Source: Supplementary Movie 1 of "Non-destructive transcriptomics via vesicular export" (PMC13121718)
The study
The authors engineer living cells to export their own mRNA in virus-like particles (a system called NTVE, switched on with doxycycline), so that gene expression can be sampled repeatedly from the culture medium without killing the cells. One test follows human induced pluripotent stem cells (hiPSCs) through a cardiac differentiation protocol.

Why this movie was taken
It is a visual check of the culture late in that protocol. Cells of the hiPSC line MRIi003-A, carrying the NTVE cassette, were seeded at 800,000 cells per well of a 12-well plate and taken through mesoderm and then cardiac induction media; this recording is labelled day 10. Single greyscale transmitted-light view, no fluorescent marker. The methods give 13.8 frames per second at acquisition; no clock is printed, and the file appears to show each image about twice, so playback timing is uncertain. Scale bar 100 µm (60× magnification is stated). Whether this well received doxycycline is not stated for the movie.

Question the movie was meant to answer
At this stage, is there any movement in the cell layer, and if so, where and with what timing?

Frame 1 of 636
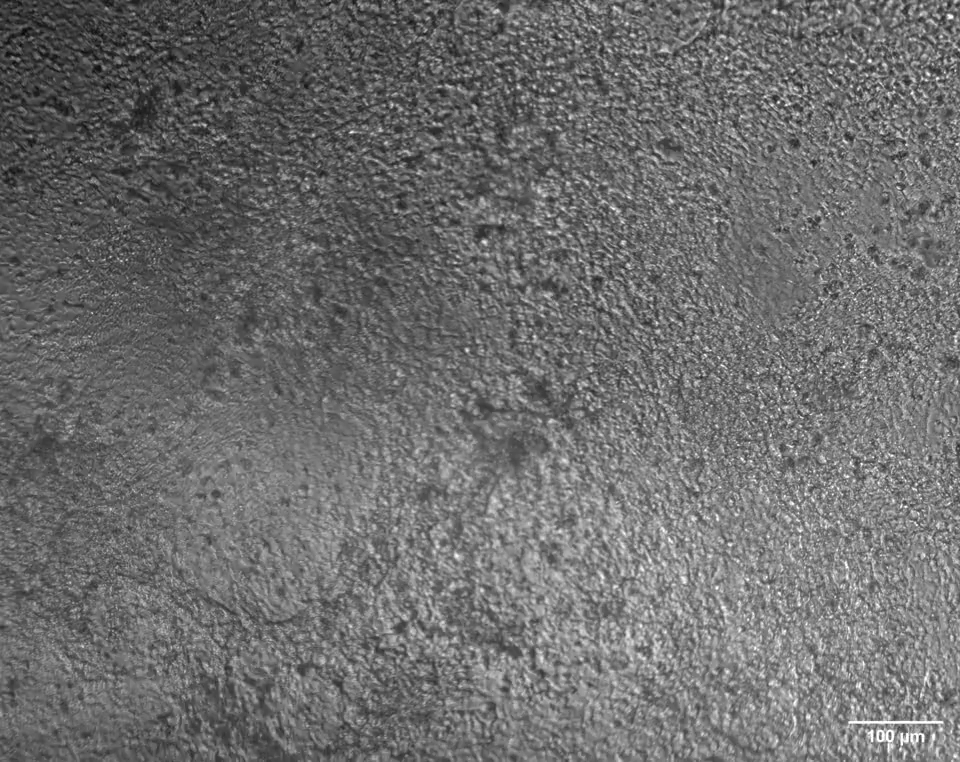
By day 10 of cardiac differentiation, the hiPSC descendants have packed into a confluent, probably multilayered sheet: the frame shows no bare substrate, only tightly crowded, refractile cells whose outlines are hard to separate. Smoother patches lie among coarser, granular areas, so the sheet varies in thickness or cell arrangement. The scattered dark clumps are probably dead cells or denser aggregates, which are common at this density.

In comparable protocols, Wnt activation drives pluripotent cells to mesoderm, later Wnt inhibition steers them to cardiac progenitors, and contraction often begins around days 7 to 12. Immature cardiomyocytes can then fire spontaneously through pacemaker currents and calcium release from the sarcoplasmic reticulum. Each action potential admits calcium, which binds troponin C and lets myosin pull on actin, while gap junctions carry the excitation to neighbours. Beating cells would therefore tug the sheet rhythmically and together, unlike slow crawling or passive drift.

The recording tests whether cells carrying the NTVE export cassette reach that working state. A single unlabelled image cannot reveal this: contrast comes from refraction, cardiomyocytes cannot be told from stromal or undifferentiated cells, and the sheet could be resting or mid-contraction. This frame serves as the positional reference for any later displacement.

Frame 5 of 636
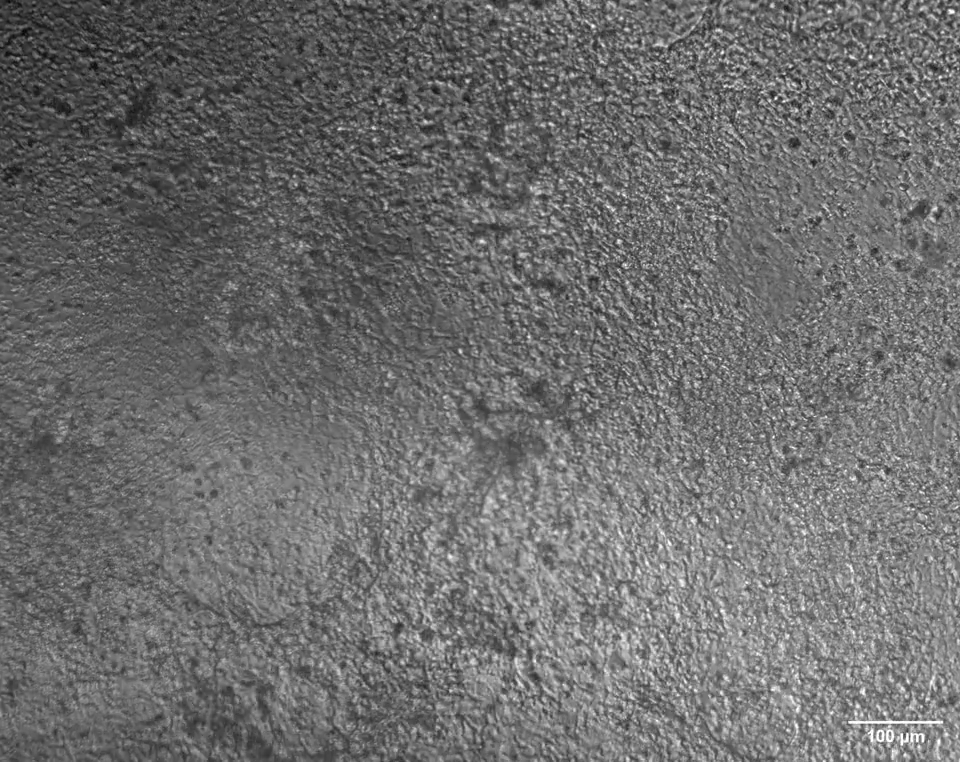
A contraction is finishing at the edge nearest the smooth patch while the rest of the sheet already lengthens again. Tissue in and around the patch, including its folded lower border, is carried about 13 µm away from the central clump, and the clump well above it moves about 6 µm the same way. Tissue at the far edge moves about 8 µm in the opposite direction, and the central clump between them only about 3 µm. Opposed movement cannot be stage drift. Local area still shrinks at the patch-side edge in the first image, then expands almost everywhere. The main dark bodies within the patch stay in place to within a few micrometres, so they probably lie outside the moving layer, as debris or cells anchored beneath it. Rounded bodies below the central clump sharpen, probably as the sheet over them changes thickness or tilt.

At the stated acquisition rate this takes about 0.15 s, far too fast for crawling or growth. Cardiomyocytes releasing actomyosin tension after shortening are the likeliest cause, though elastic recoil contributes. Repetition is still needed to establish beating.

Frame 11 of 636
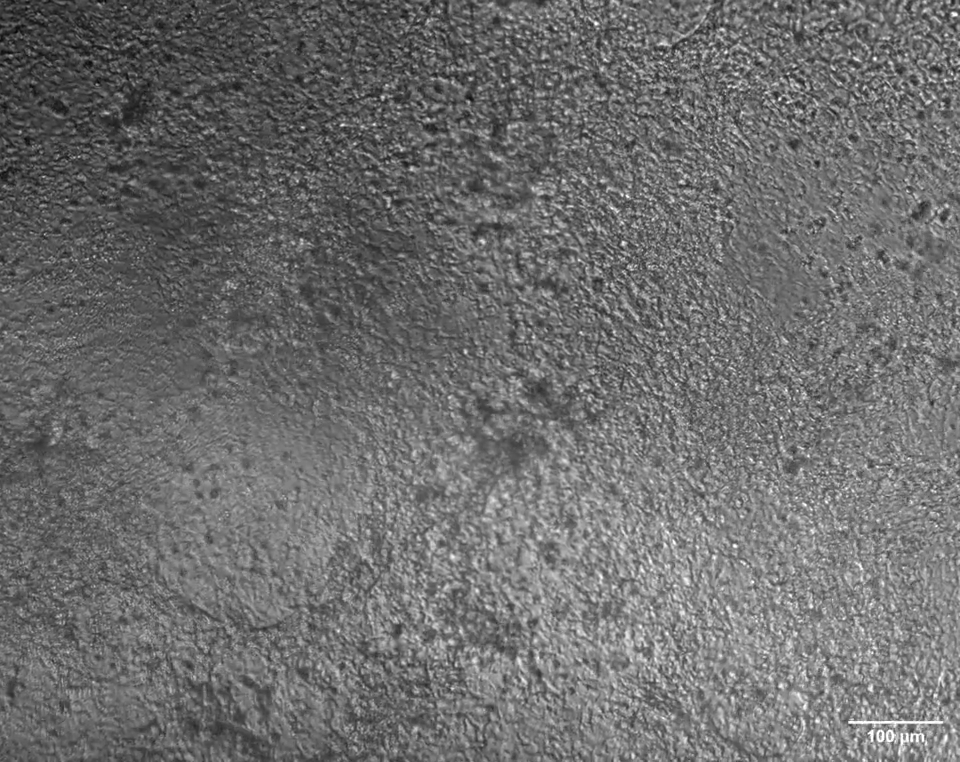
The sheet is relaxing. Re-lengthening fades first at the far edge and then across the patch, so relaxation crosses the field in order instead of occurring everywhere at once. The far-edge tissue travels about 11 µm farther from the central clump, while the patch border moves only about 3 µm more before it reverses. The clump again shifts least.

By the end of the interval the movement has changed character: clump, patch and most surrounding tissue slide slowly together toward the far edge, about 2 µm per image or roughly 30 µm/s, with little change in local area. That is translation of the layer, not local shortening. Tissue beyond the view may be pulling it, or it may be slow elastic recovery after the last contraction.

The staggered relaxation fits cardiomyocytes that were activated in sequence and are now returning calcium to the sarcoplasmic reticulum in the same order, letting crossbridges detach. In human embryonic stem-cell-derived cardiomyocyte monolayers conduction was about 35 mm/s at day 18 (PMC5339708), which would cross this roughly 1 mm field in about 30 ms, so the longer lag here implies slow conduction or mechanical delay. Repetition is still unproven.

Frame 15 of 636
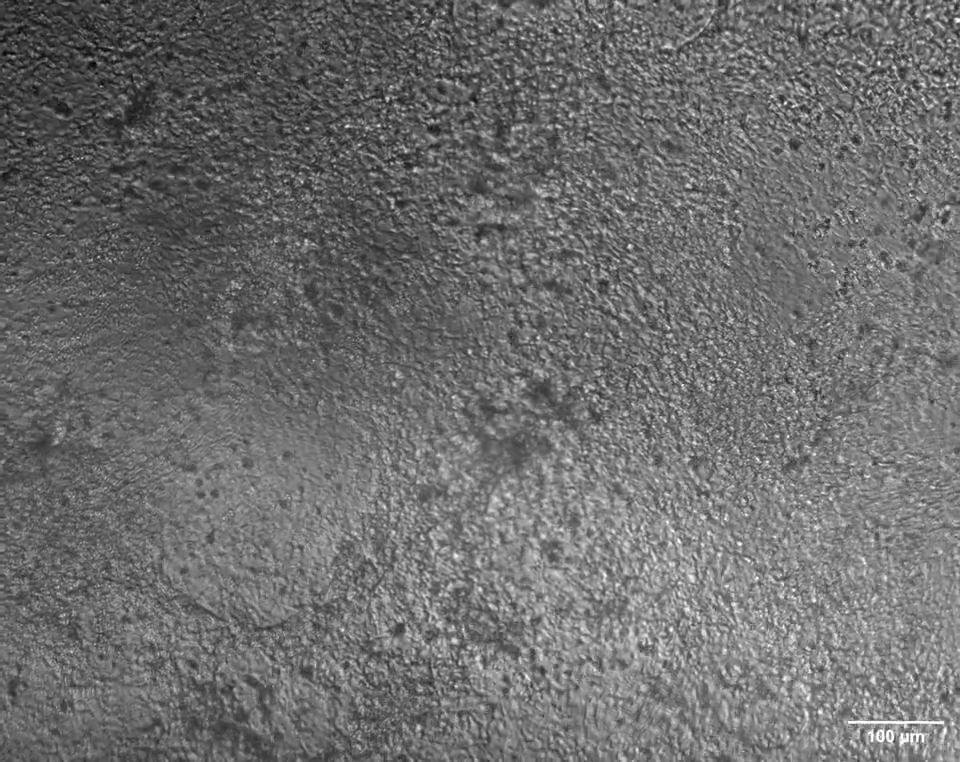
A new contraction begins at the far edge while the rest of the sheet is still quiet. In the last image of the interval, tissue between the clump and the far edge moves about 5 µm outward while the outermost tissue reverses and moves inward, so the two converge and local area there shrinks by up to about 4% in a single image. Such convergence is direct evidence of shortening, which a sliding sheet or a stage shift would not give. The central clump, the patch and its border simply slide together by 3 to 4 µm toward the far edge, without measurable local shortening.

The fine parallel lines that now appear at the far edge, with the smoother look of the strip beside them, are mostly blur along the direction of this fast movement, so they do not show that the tissue has folded or aligned.

The order suggests that excitation is entering from beyond the far edge and has reached only the first cardiomyocytes in view. There, calcium release would let myosin pull on actin, and the slower slide of the rest is probably those cells drawing quieter neighbours toward them. Whether the contraction spreads inward is not yet shown.

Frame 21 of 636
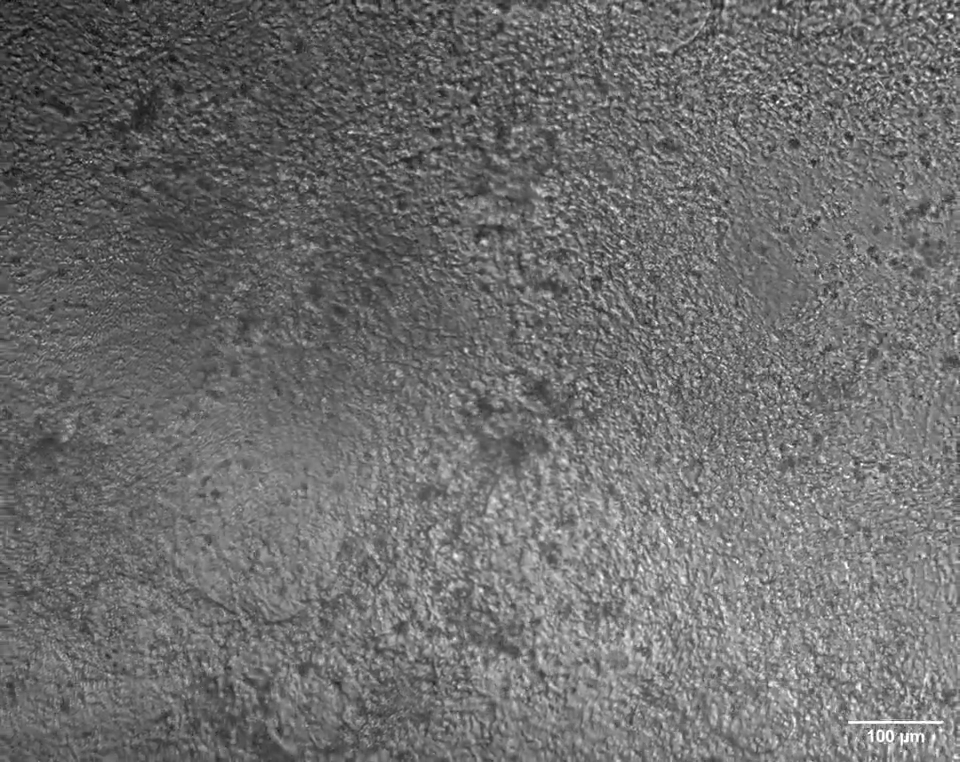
The contraction sweeps across the sheet as a travelling band. Far-edge tissue is hauled about 20 µm inward, including about 11 µm in one image (roughly 150 µm/s). The band of shrinking area then passes the central clump and reaches the patch, whose border moves about 13 µm toward the clump, with the upper clump moving about 9 µm the same way. Far-edge tissue is already lengthening as the patch shortens, which explains why the two sides do opposite things. The clump is pulled first one way and then the other, so its net shift is only about 2 µm. The parallel far-edge lines are strongest at peak speed and largely gone once the tissue slows, as expected of motion blur.

The band crosses the roughly 1 mm field in about a quarter of a second, or 3 to 4 mm/s if the stated acquisition rate applies. In human embryonic stem-cell-derived cardiomyocyte monolayers electrical conduction was about 35 mm/s at day 18 (PMC5339708), so these younger cells are probably weakly coupled or interrupted by non-muscle cells, although mechanical delay may add to the lag.

Every region has now returned to within about 1 µm of its starting place, closing one full cycle.

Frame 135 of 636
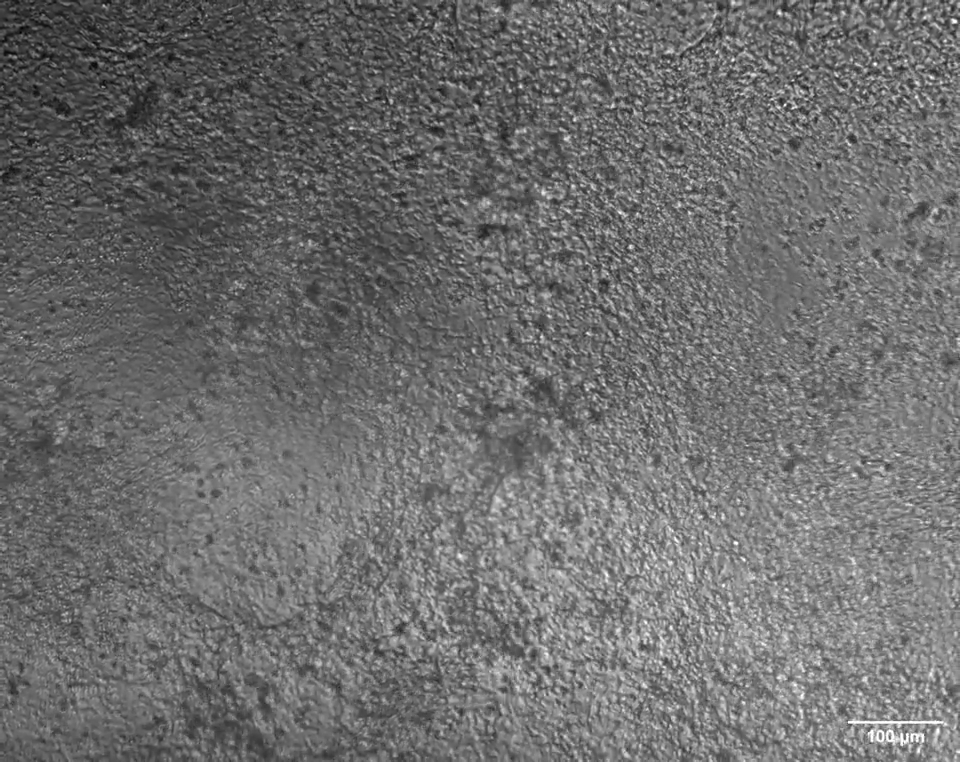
The cardiac sheet is now clearly beating: about six more cycles have passed, each near 19.6 file frames with under 1% variation. If each image is shown twice, the stated rate gives 0.71 s per beat, about 85 per minute. Every beat repeats the same order, with shortening entering at the far edge, passing the central clump and ending beyond the patch. This frame catches the band partway across, between the far edge and the clump, where fast-moving tissue is streaked by blur.

At a given place the area shrinks over roughly 0.15 s and takes longer to recover. A fast stroke and slower return fit action potentials releasing calcium, then slower calcium reuptake and crossbridge detachment, so shortening is now identified by its own signature. A constant direction suggests one dominant pacemaker beyond the far edge.

The dark rounded bodies below the patch sharpen quickly as local shortening ends, then blur gradually. They move only a few micrometres while the surrounding layer slides much farther, so their changes probably reflect the sheet passing or thickening over them. The tissue returns to within about 2 µm of the same phase of the first full beat, so the strain is elastic and nothing has torn loose.

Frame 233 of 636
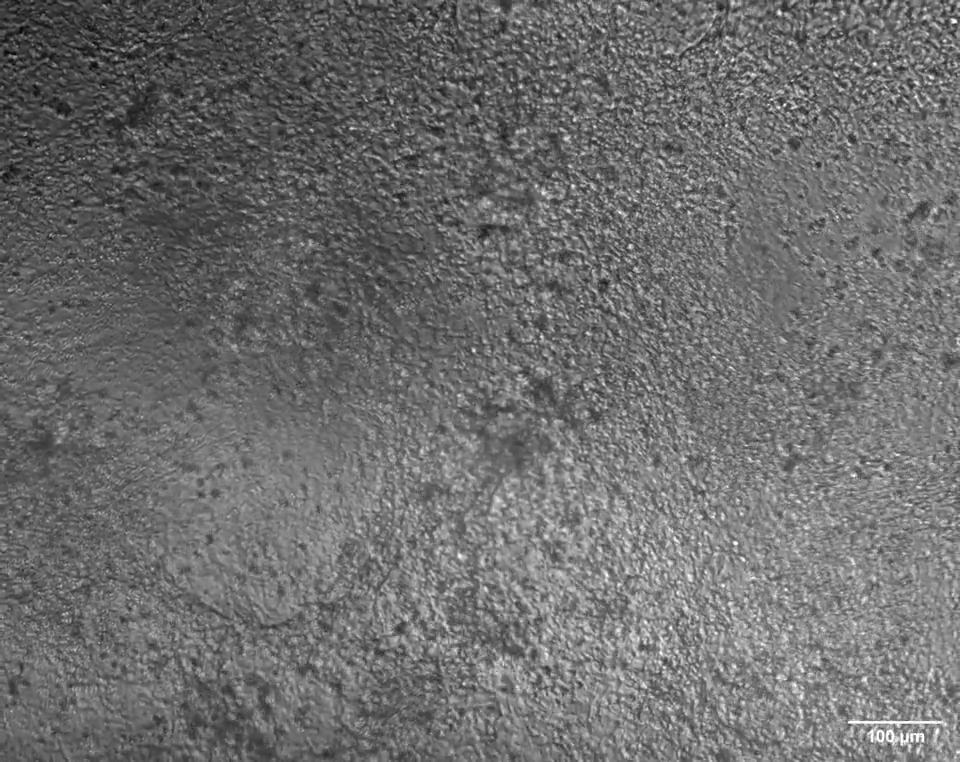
The cardiac sheet keeps beating without visible fatigue or reorganisation: five beats after the last view, the patch, its border, the central clump and the far-edge tissue are back within about 1 µm of where they were. Because almost exactly five periods have passed, the contraction band is again caught between the far edge and the clump. The period is still about 19.6 file frames and the stroke at the far edge is as fast as before, so neither rate nor amplitude has obviously changed.

Such regularity suggests that the pacemaker cells depolarise steadily and that calcium stores refill between beats. In other spontaneously active hiPSC cardiomyocytes the inward-rectifier potassium current is almost negligible and the resting phase is depolarised (PMC4315032), which helps the membrane drift back to threshold.

The central clump is not outside the beat, although it travels least, by roughly 8 to 11 µm per cycle compared with up to about 20 µm at the far edge. Shortening passes through the tissue around it in turn. It is therefore pulled first toward the incoming contraction and then toward the departing one, and the two pulls largely cancel. The images do not show whether the clump itself contains contracting cells.

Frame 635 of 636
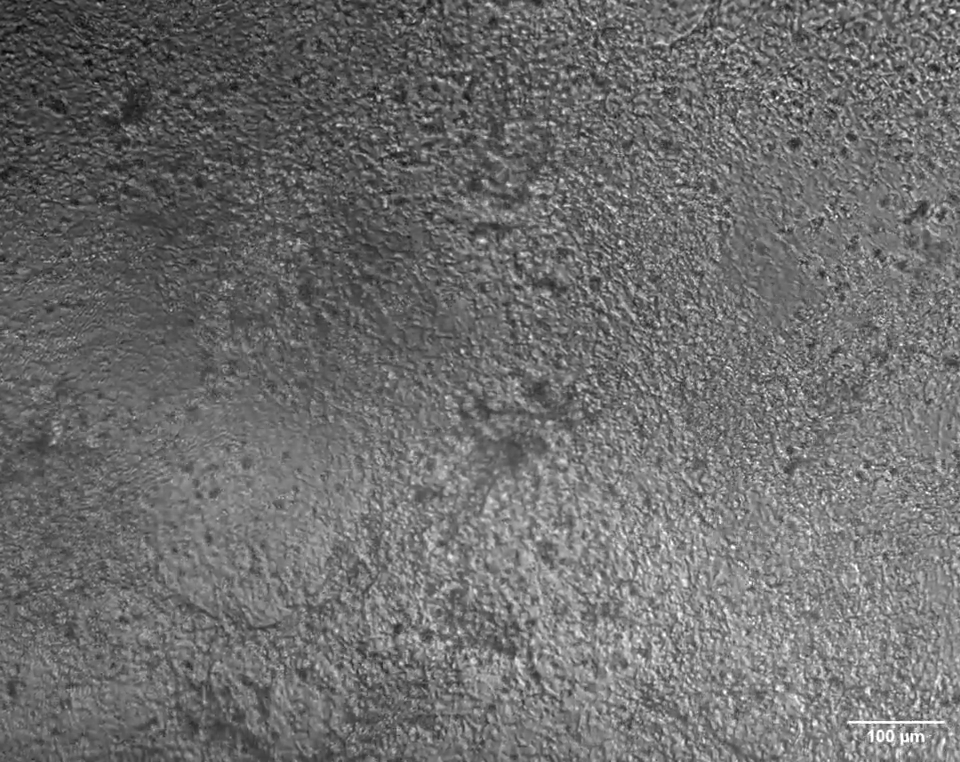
The cardiac sheet has completed about twenty more beats, roughly 15 s of work at the stated rate, with no sign of tearing, drift or slowing. The onsets remain about 19.6 file frames apart, no beat is missed, and the far-edge stroke keeps its speed. This frame falls in the relaxing part of a cycle and matches the same phase of the first beat to within about 1 µm, so the cells recover their resting arrangement after each contraction.

The contraction still crosses the tissue in one direction, from the far edge to the patch side. The regions therefore differ in timing because one wave reaches them in turn, and separate pacing is not required. The far edge looks less streaked than in the previous view because its tissue is now moving slowly. The lower bodies are sharp because the stroke has passed, and the main bodies inside the patch remain in place and visible.

A wave this constant fits a stable pacemaker and gap-junction coupling that is sufficient, though probably slow. The movie therefore shows that cells carrying the NTVE cassette can form rhythmically contracting, linked tissue by day 10. It cannot show whether active mRNA export alters beating, because doxycycline status is unknown and there is no comparison well.

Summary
By day 10, the hiPSC-derived sheet works as rhythmically contracting tissue. About 32 contractions enter at the far edge during the movie, 19.6 file frames apart, with interval variation under 1% and no missed beat. If each image appears twice, the stated rate gives 0.71 s per beat, about 85 per minute over 23 s.

Each beat is a travelling wave. A band where local area shrinks passes the central clump and ends beyond the smooth patch; tissue behind it lengthens more slowly. The wave crosses the roughly 1 mm field in about a quarter of a second, near 3.7 mm/s. Tissue moves about 10 to 20 µm per beat and returns to within about 1 µm, as frames 1 and 21 show. Speeds depend on the stated frame rate, and distances on the scale bar.

In known cardiomyocytes, pacemaker depolarisation triggers calcium release and actomyosin shortening; calcium reuptake permits relaxation. That chain is inferred here.

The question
Yes: the layer moves rhythmically, essentially everywhere in view, in a fixed order. Displacement is largest at the far edge (about 20 µm) and smallest at the central clump (about 8 to 11 µm), which is pulled in opposite directions in turn. The far edge and the patch differ in phase because the wave reaches the patch later: frame 15 catches its arrival at the far edge, and by frame 21 the patch is shortening while the far edge lengthens. Opposed motion excludes stage drift. Converging tissue identifies the shortening phase, but the images cannot show which individual cells contract and which are pulled. The pacemaker probably lies beyond the far edge. Nothing here shows whether mRNA export affects beating.

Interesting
First, the wave is slow. In human embryonic stem-cell-derived cardiomyocyte monolayers electrical conduction was about 35 mm/s at day 18 and rose with age (PMC5339708). Weak early gap-junction coupling, low sodium current or intervening non-muscle cells could explain it; mechanical delay could contribute. I am confident of the direction and delay, less of the cause. Fast calcium or voltage imaging, with blebbistatin to stop movement, would separate excitation from mechanics; connexin 43 and α-actinin staining would test coupling and cell composition.

Second, before each new shortening most of the field slides slowly together toward the far edge, with little local area change. Tissue upstream may already be contracting and pulling it, or elastic recovery may continue. Confidence is low. A wider field or traction-force measurement would decide.

Third, timing and direction stay constant over about 32 beats, suggesting one dominant pacemaker. A multielectrode array could locate it, and the pacemaker-current blocker ivabradine could test its mechanism; paired wells with and without doxycycline would show whether export changes rate or conduction.

